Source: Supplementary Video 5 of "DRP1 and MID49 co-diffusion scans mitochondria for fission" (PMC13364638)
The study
The authors use live-cell super-resolution microscopy (structured illumination, SIM) to follow DRP1, a large GTPase needed for mitochondrial division, in human cells, and ask how it behaves on the mitochondrial outer membrane and what its adaptor proteins do to that behaviour.

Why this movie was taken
It is part of the basic description in unperturbed U2OS cells whose own DRP1 gene was tagged with HALO by CRISPR–Cas9 (some untagged DRP1 may remain). It is a 3D rendering, single panel. Magenta: mitochondria (MitoTracker). Grey spheres: detected HALO–DRP1 particles (labelled with a fluorescent HALO ligand). Coloured lines: computed particle tracks, coloured by time (blue early, red late); tracks are already drawn in the first frame. Nine z-planes, 0.126 µm apart; 21 frames. The caption gives 4.47 s per frame, but the printed clock runs from 0 to 20 s, so real timing is uncertain. The printed scale bar reads 1 µm; the caption says 0.5 µm.

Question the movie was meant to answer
Where are individual DRP1 particles relative to the mitochondrion over time, and does their position change, and if so in which directions?

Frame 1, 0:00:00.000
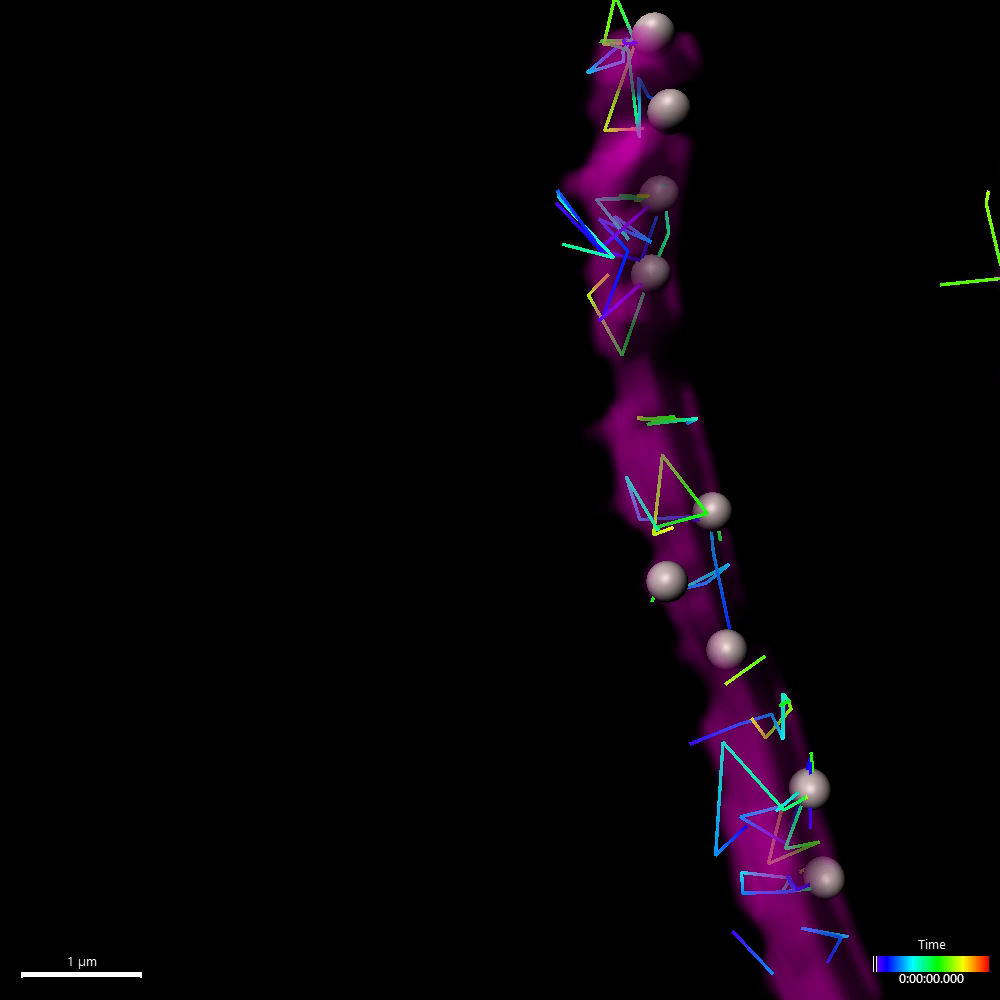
DRP1 is a cytosolic GTPase that adaptors such as MFF and MiD49/51 recruit to the mitochondrial outer membrane. From other work, it assembles there into oligomers that can wrap the tubule and, by hydrolysing GTP, constrict it, often where ER and actin have already narrowed it. Many DRP1 assemblies never lead to division. This experiment asks what those assemblies do on an unperturbed mitochondrion: stay put, slide along it, move around it, or exchange with the cytosol.

At the start, the mitochondrion is one elongated, uneven tubule with bulges and thinner stretches but no clear break. Nine DRP1 particles are spaced along it, mostly on one flank, with one toward the opposite side. Two look veiled by the MitoTracker signal, probably because they sit behind or partly within the rendered volume. MitoTracker mainly reports the mitochondrial interior, so a particle at its edge fits the outer membrane. The thinner neck in the upper half carries no detected particle, so DRP1 does not simply mark every narrowing.

The predrawn tracks are a preview, not motion yet seen: many zigzag across the tubule, others run along it. With particles this close together, some jumps could be linking errors or unresolved exchange.

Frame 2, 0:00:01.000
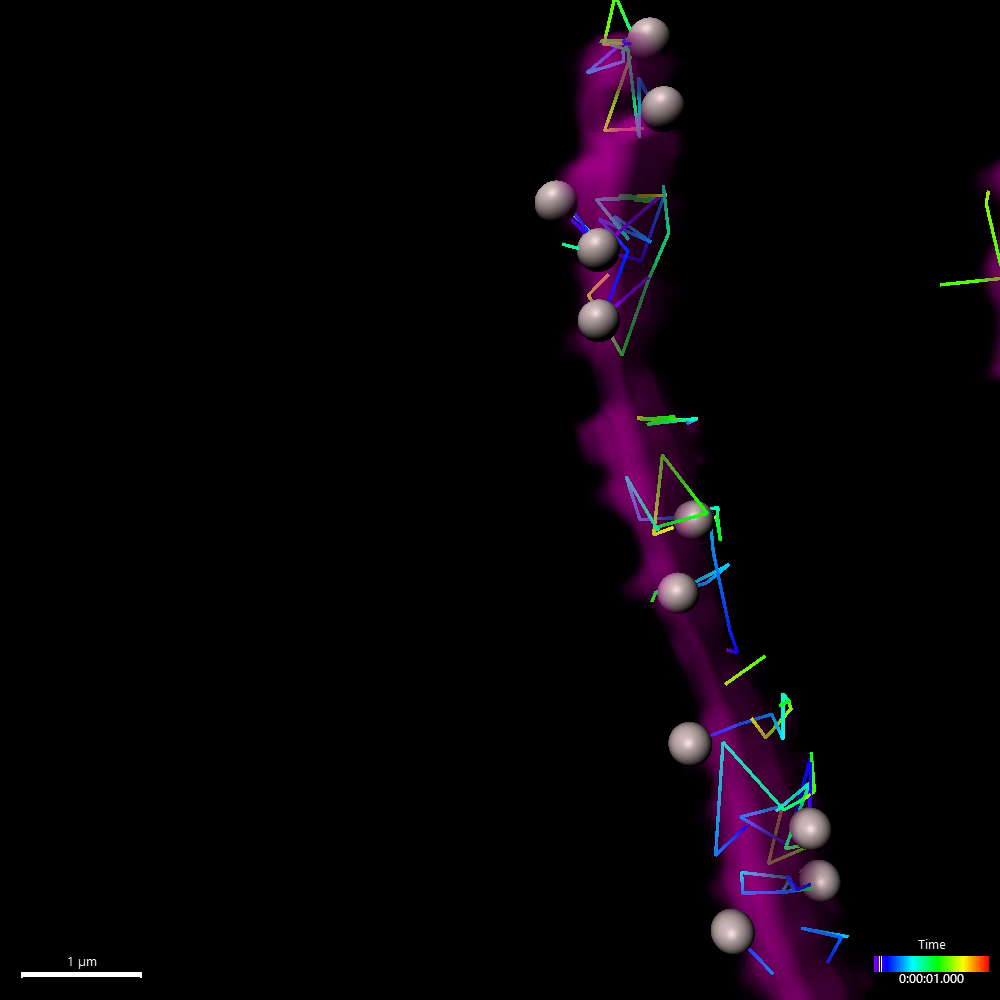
Some DRP1 assemblies stay anchored while others change position, and the clearest displacement is across the tubule. The two particles in the upper bulge, previously veiled, now lie unveiled near the opposite flank; their tracks link each by one oblique step that also runs lengthwise toward the neck. Lower down, another particle shifts mainly along the mitochondrion. The pair near the upper tip and one lower particle barely move, so the whole organelle drifting cannot explain these jumps. Membrane-bound oligomers could be diffusing around the curved outer membrane, but loss at one site and assembly at another would look the same at this sampling.

Three particles are newly detected along the flank that was almost empty, probably by recruitment, growth past the detection threshold or entry into the imaged volume. One mid-tubule particle is no longer detected, but its track continues later, favouring a missed detection over lasting release. The mitochondrion remains continuous, without division.

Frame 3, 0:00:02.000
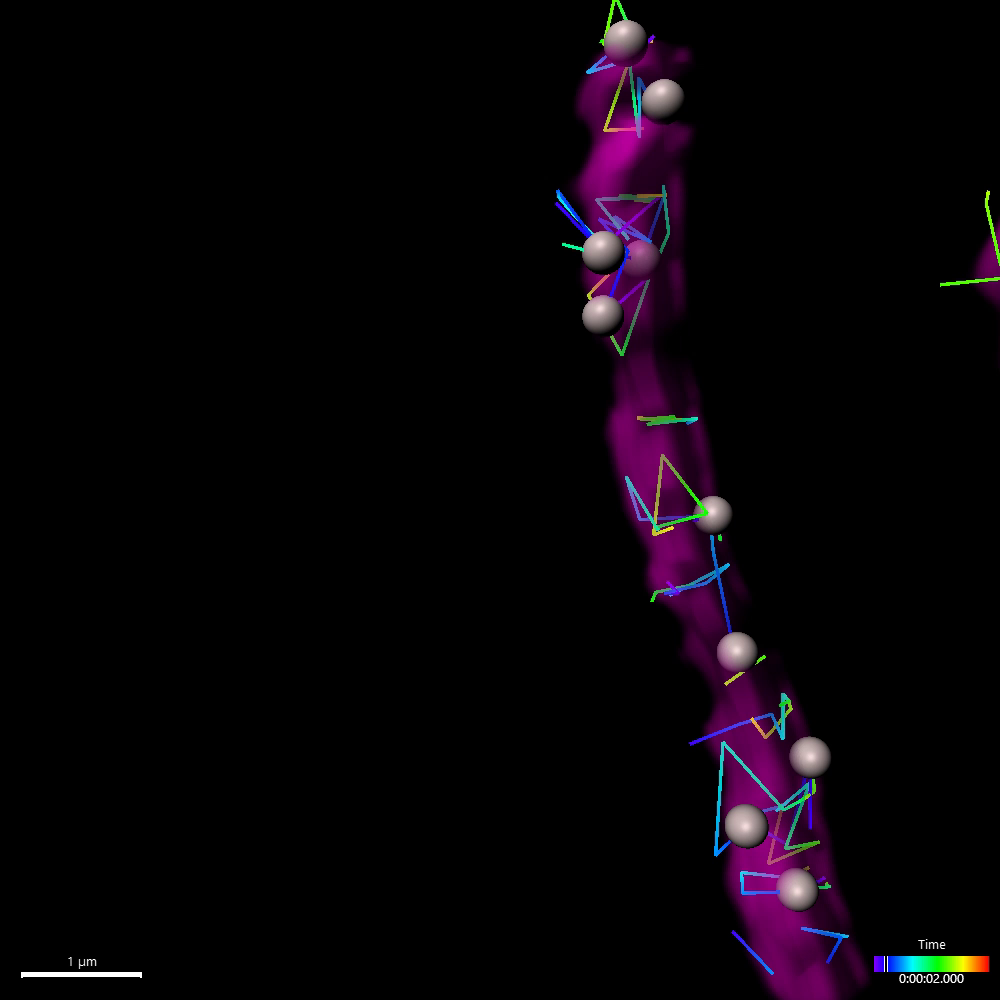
Lengthwise and crosswise movement now coexist on the same stretch of mitochondrion, so DRP1 assemblies are not confined to one direction. In the lower half, one particle steps along its flank by about 0.6 µm on the printed scale bar, while its neighbour shifts inward across the tubule by about 0.2 µm. The second particle near the upper tip holds its place. The mitochondrion itself swings back sideways by roughly 0.1–0.25 µm at its middle, enough to carry passively the mid-tubule DRP1 particle that shifts the same way. It cannot explain the neighbour moving inward, against that shift.

The missing mid-tubule particle is detected again almost where it was lost, supporting a missed detection. Of the three particles newly seen last time, the one beyond the upper bulge is linked about 0.6 µm obliquely inward, though identities in that crowded bulge are ambiguous. The other two are undetected again, yet their tracks resume later; fluctuating assembly size, brief unbinding and rebinding, or movement in depth could produce this. The thin neck remains intact and without detected DRP1.

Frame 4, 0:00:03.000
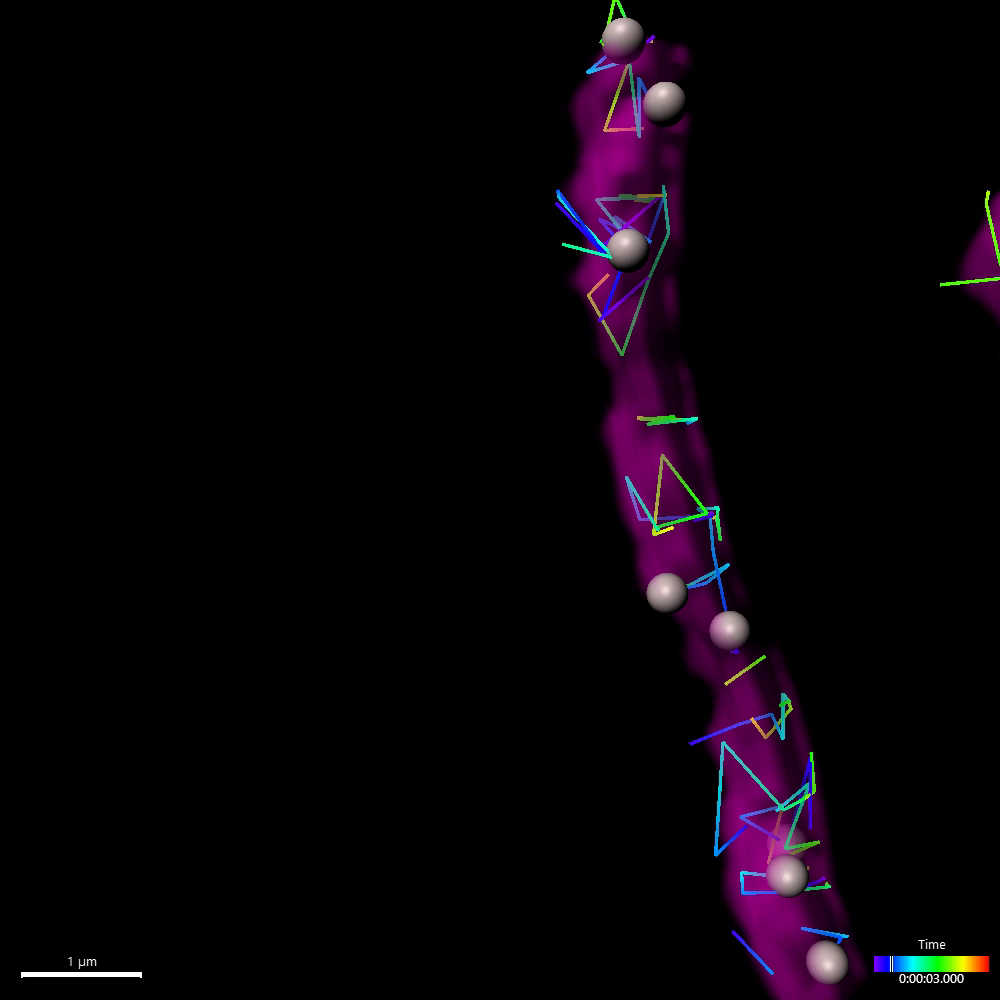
DRP1 occupancy is now being redistributed while the mitochondrion keeps its continuous shape. Near the middle, one assembly starts moving along the tubule, by about 0.2 µm toward the upper end. Its track continues that way, so lengthwise diffusion on the membrane is plausible. On the opposite flank, DRP1 is detected again where a track had already begun, probably one of the sites that went silent last time. Such returns suggest persistent sites that fluctuate or exchange DRP1, though missed detection remains possible.

The upper bulge drops from three detected particles to one. Dissociation, coalescence below the resolution limit or missed detection could explain this, so fusion of oligomers cannot be claimed. In the lower half, the particle that had stepped along its flank is gone from there, and a veiled one appears further down and inward. If they are the same, it reversed, which argues against steady one-way transport. A track begins near the lower end, consistent with recruitment. The tip pair again barely moves.

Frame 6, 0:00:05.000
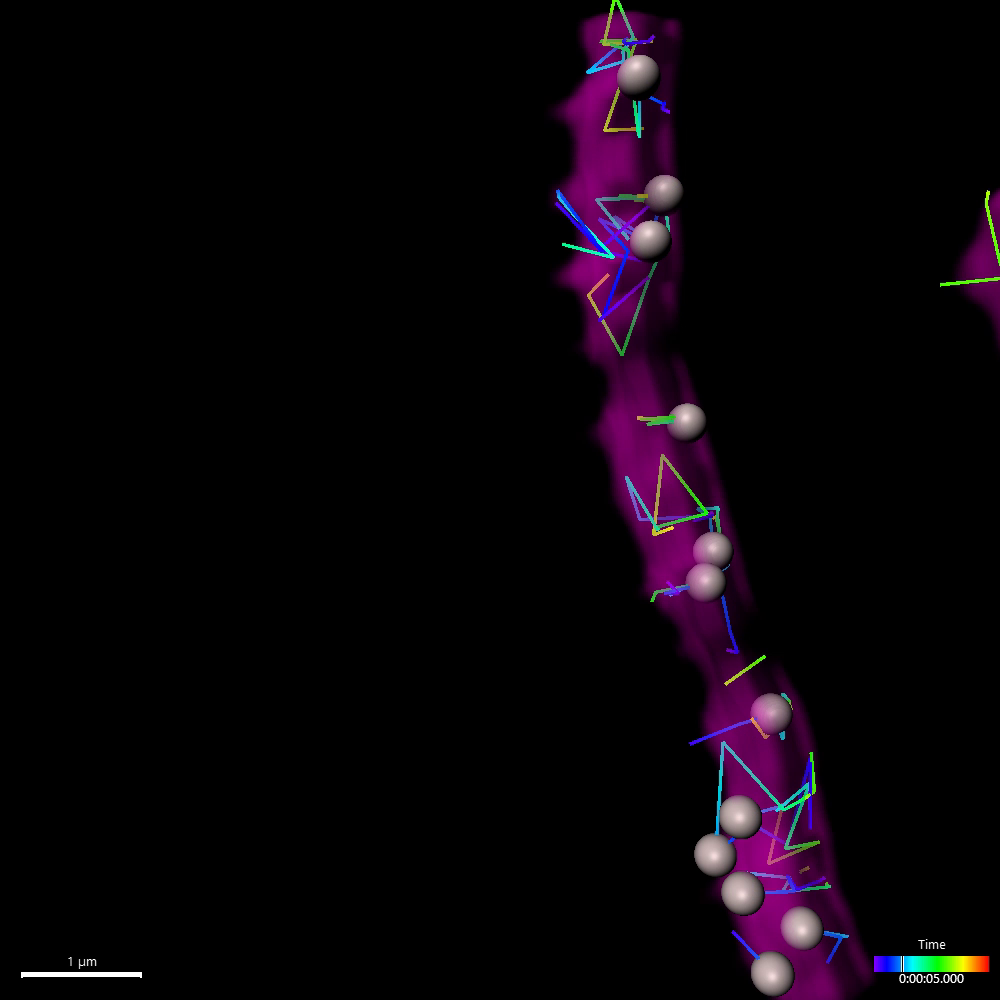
Crosswise movement now dominates, and it runs both ways. The long-static mid-tubule assembly crosses by about 0.35 µm in the last step, as does a veiled particle below it, by about 0.3 µm, while two assemblies near the lower end cross toward the opposite flank by 0.3–0.4 µm. These opposed shifts rule out whole-organelle drift; diffusion around the tubule fits, though local reshaping or exchange between sites could contribute. Meanwhile one assembly, undetected for a time point, is linked to a position roughly 0.7 µm along the tubule toward the upper end.

DRP1 detections rise from eight at 0:00:03 to twelve. Three lie clustered along the lower flank, but their tracks do not all favour fixed sites that refill: one has just crossed there, another is linked from further inward after a missed time point, and the third resumes about 0.35 µm from where it was last seen. The upper bulge again holds two particles, which weakens lasting coalescence as the reason for its earlier drop. The tip pair's stability was temporary: one particle creeps toward the tip and the other is no longer detected. The mitochondrion stays continuous, so this redistribution is not accompanied by division.

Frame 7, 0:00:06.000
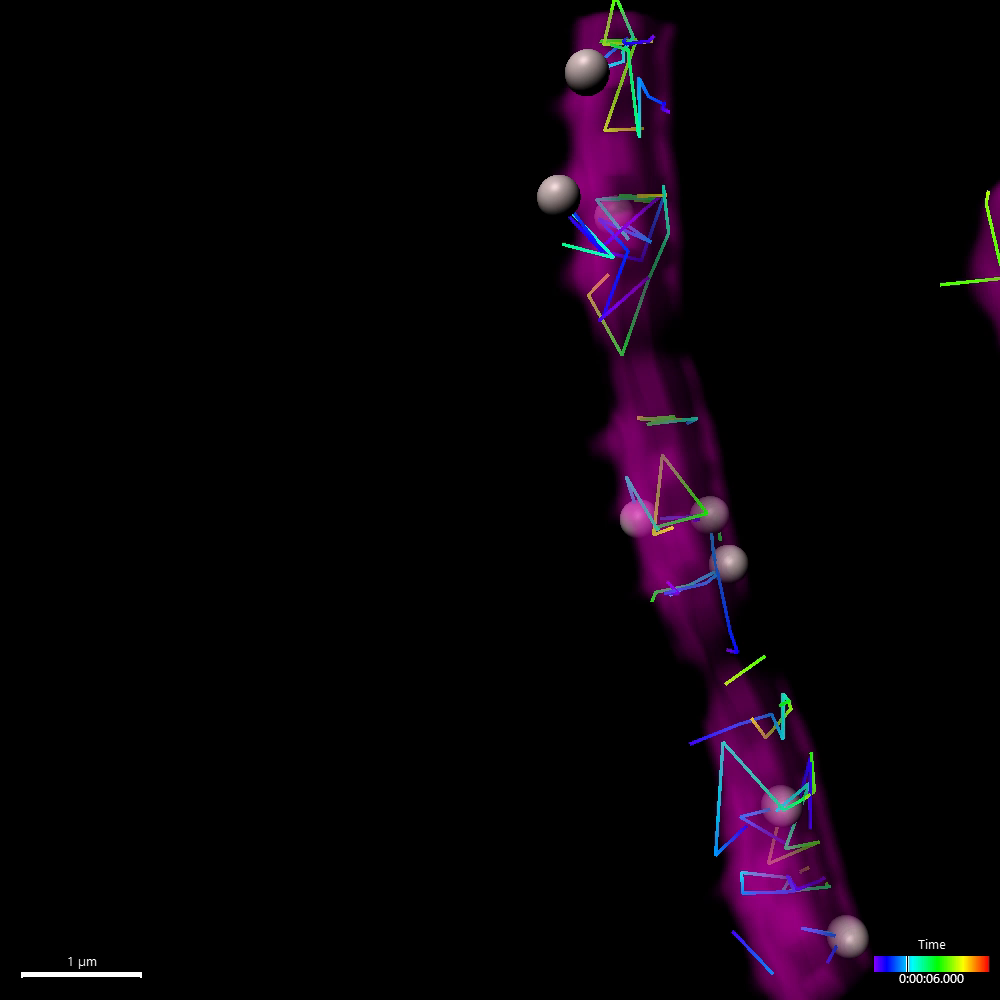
Individual DRP1 assemblies are again crossing the mitochondrion in opposite directions, while overall detections fall from twelve to eight. Near the upper tip, the assembly lost last time is linked about 0.4 µm obliquely toward the flank facing the bulge's outgrowths, and its neighbour is undetected instead. Two in the lower half cross the other way by about 0.4 µm. At mid-tubule, an assembly undetected for several time points is linked across the tubule by about 0.6 µm, now veiled at the opposite flank. The organelle itself shifts far less, so movement around the tubule or exchange between sites fits better than drift. In the middle, two adjacent assemblies separate, one moving lengthwise toward the upper end and the other outward across the tubule.

In the upper bulge, DRP1 is detected again just outside the MitoTracker edge, at a position its track visits repeatedly. This suggests shuttling or recurrent assembly, though alternating identities could mimic it.

The lower-flank cluster has dispersed: one assembly crossed inward and two went undetected, so its occupancy was brief. Most lost particles have tracks that resume; one near the lower end does not, making release or exit from view possible. No division accompanies these changes.

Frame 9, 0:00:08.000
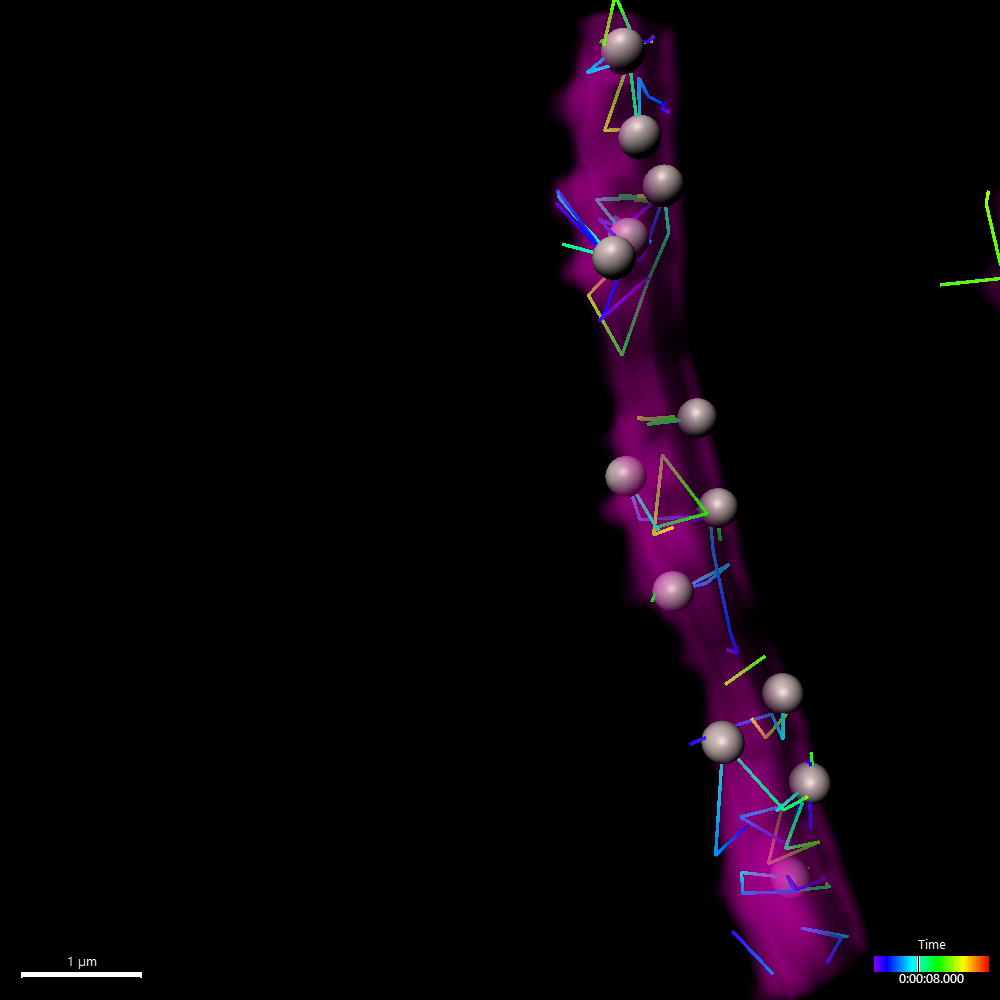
DRP1 assemblies cross the tubule reversibly here. The mid-tubule one that had moved outward swings back by about 0.55 µm, almost to its original position, and stays there in the next time point. This reversal fits diffusion around the membrane better than directed transport, though alternating use of two nearby sites remains possible. In the upper bulge, the assembly beyond the MitoTracker edge shifts only slightly, then is linked obliquely inward to a place it visited before. Lengthwise movement continues too: in the lower half, one assembly steps roughly 0.4 µm toward the upper end while neighbours below it cross outward. An assembly from the dispersed lower-flank cluster reappears almost 1 µm further up the same flank after two missed time points, a gap long enough to allow a linking error.

Detections dip from eight to seven, then jump to thirteen, too abruptly to assume pure recruitment. Most of those gained, including one below the upper neck, lie on existing tracks, so many probably regained signal or had been missed. Another near the lower end disappears as its track ends, consistent with release or exit. Neither narrowing divides.

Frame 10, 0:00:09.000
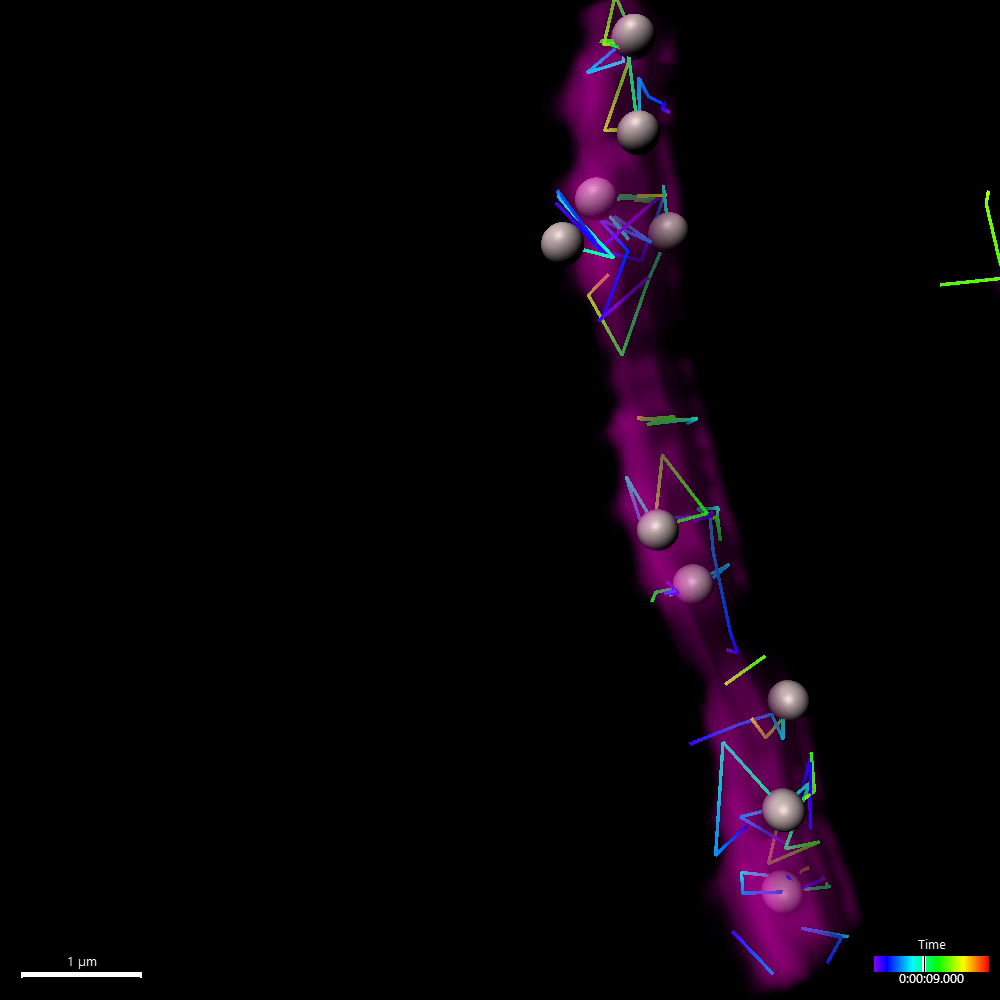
DRP1 assemblies in the upper bulge now spread apart in three directions, hard to explain by one drift or pull on the mitochondrion. One moves outward across the flank by about 0.4 µm, back beyond the MitoTracker edge; another moves lengthwise toward the neck by a similar distance; the veiled one moves obliquely toward the tip and outward flank. The repeated outward excursion strengthens the case for shuttling or reuse of one site. That site probably lies on the outer membrane or a closely apposed one such as ER, where DRP1 is known to assemble in other work.

Below the neck, one assembly moves obliquely inward and away from the upper tip by about 0.5 µm, combining both directions. Nearer the lower end, two tracks meet at a single detected particle, so coalescence, loss of one assembly or a linking error are all possible.

Detections fall from thirteen to ten. Both lost mid-tubule particles have tracks that resume, arguing against permanent release. The neck remains continuous and without detected DRP1.

